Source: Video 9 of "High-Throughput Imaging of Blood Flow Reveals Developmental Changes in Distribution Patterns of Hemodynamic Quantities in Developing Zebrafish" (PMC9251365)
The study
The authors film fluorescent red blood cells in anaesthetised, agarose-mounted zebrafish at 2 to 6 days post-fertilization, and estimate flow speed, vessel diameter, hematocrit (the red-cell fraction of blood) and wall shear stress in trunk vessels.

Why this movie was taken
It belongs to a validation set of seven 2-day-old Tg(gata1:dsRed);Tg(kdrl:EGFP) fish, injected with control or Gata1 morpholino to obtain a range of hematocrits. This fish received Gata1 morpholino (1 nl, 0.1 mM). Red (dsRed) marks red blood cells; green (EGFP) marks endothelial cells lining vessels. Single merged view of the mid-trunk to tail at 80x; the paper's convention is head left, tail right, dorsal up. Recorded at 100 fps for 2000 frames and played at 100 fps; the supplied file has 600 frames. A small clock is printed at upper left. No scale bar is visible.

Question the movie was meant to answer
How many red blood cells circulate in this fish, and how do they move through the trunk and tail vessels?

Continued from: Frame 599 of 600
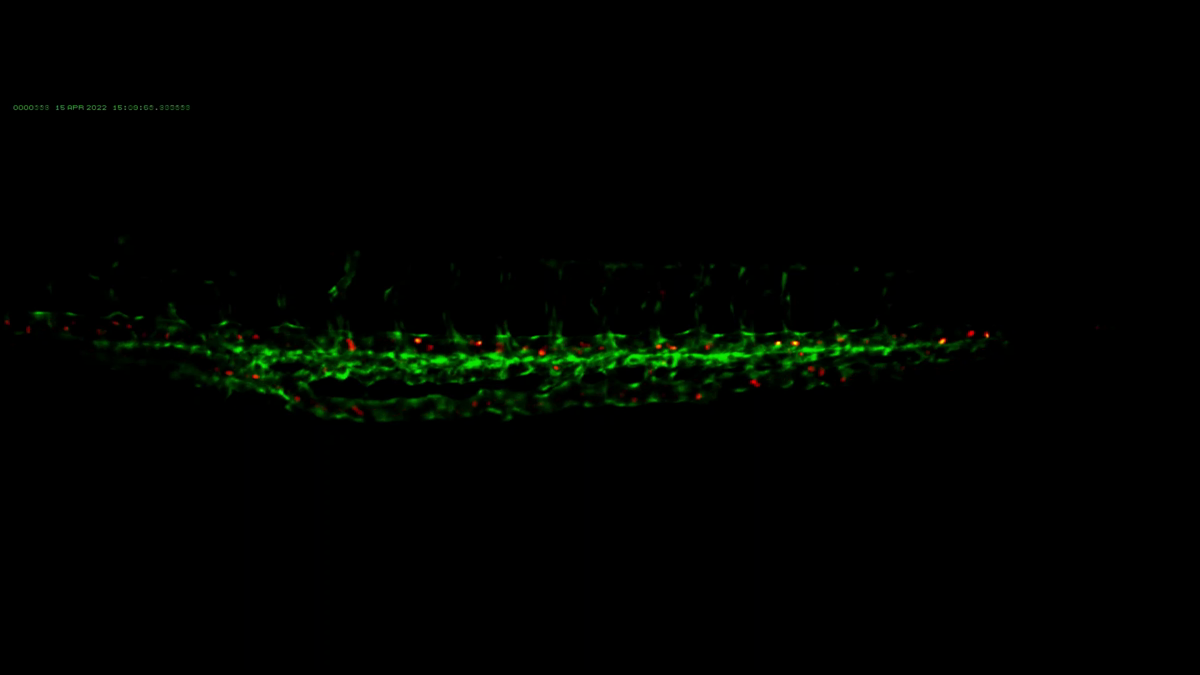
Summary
The heart drives thinned blood tailward through the dorsal aorta. Red cells round the tail turn and return headward through the ventral plexus and caudal vein, while a few cross intersegmental loops. Circulation continued throughout the roughly 20 s recording, with a steady beat of about 153 per minute, and the EGFP-marked vessels showed no visible remodelling. In each beat aortic cells surge, then slow about eightfold in the posterior aorta and almost stop farther forward. Venous cells slow only three- to fourfold and lag the posterior aorta by about 0.05 s. Cells travelled in uneven batches that stayed together from anterior aorta to posterior aorta (about 0.8 s), posterior vein (about 0.45 s more) and forward plexus (about 0.4 s more). On nearly every beat some cells left the aorta ahead of the tail tip, crossed a connecting channel and rejoined the vein; this was clearest at 12.0 to 12.2 s. A cell lodged in a mid-tail intersegmental artery rocked in place until about 7.2 s, then slid back to the aorta. The bend always cleared. Partial Gata1 loss probably explains the sparse blood.

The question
The movie answers the first part partly. About 60 dsRed-marked cells are detectable at a time (range 42 to 79 across all frames), mostly well separated. The same detection finds about 180 in a control-morpholino fish filmed the same way, about 86 in another moderately affected fish and about 16 in a strongly affected one. This fish therefore shows roughly a third of that control's visible cells. It is one control, crowding hides cells in it, and knockdown could dim the reporter, so this is not an exact reduction. It is also not the fish's total: the heart, head and anterior trunk are outside the view.

Movement is answered clearly. Frames 77–89 and 323–387 show pulsatile tailward aortic flow, passage around the bend and headward venous return. Cells climb some intersegmental vessels and descend others in a roughly even mix (about six arteries and seven veins among those carrying cells), crossing headward or tailward in the dorsal longitudinal vessel (for example frames 109–131, 250–292 and 323–349). In other work, trunk intersegmental arteries and veins also form in about equal numbers [PMC6737902]. Absolute speeds remain unread without a scale.

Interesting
1. Local hematocrit swings as batches pass; the posterior aorta holds anywhere from 4 to 19 cells. The variance of these counts is no larger than expected for independently spaced cells, so chance spacing is enough to explain them, and no rhythm of batch release needs to be assumed. The tail shortcut can also regroup cells for a moment (frames 361–371). Overlapping cells lower the measured variance, so the test is approximate. Compare count variance and autocorrelation across control and knockdown fish with random-spacing simulations.

2. The venous pulse is delayed by about an eighth of a beat and damped relative to the aorta. For the first 0.05 s or so of each aortic surge the vein can still be slow or slowing (frames 81–83 and 377–379); afterwards both slow together, the vein less. Vessel-wall recoil may store flow between beats. I am confident of the lag and damping, not the mechanism. Measure both vessels in the full 100 fps data alongside the heartbeat, then alter heart rate or wall stiffness.

3. Some dsRed cells stop or creep while others stream past, and they do so at particular places. In one intersegmental artery a cell was held for 7.2 s, and two later cells stopped at almost the same spot (frames 286–298 and 535–555). Cells also hold repeatedly just below the aorta near the posterior intersegmental vein. Recurrence at fixed sites favours narrow or stagnant channels, though adherent cells or resident gata1-expressing progenitors remain possible for others between the main vessels. Photoconvert individual cells, add a plasma tracer, and follow them with stage markers in controls and knockdowns.

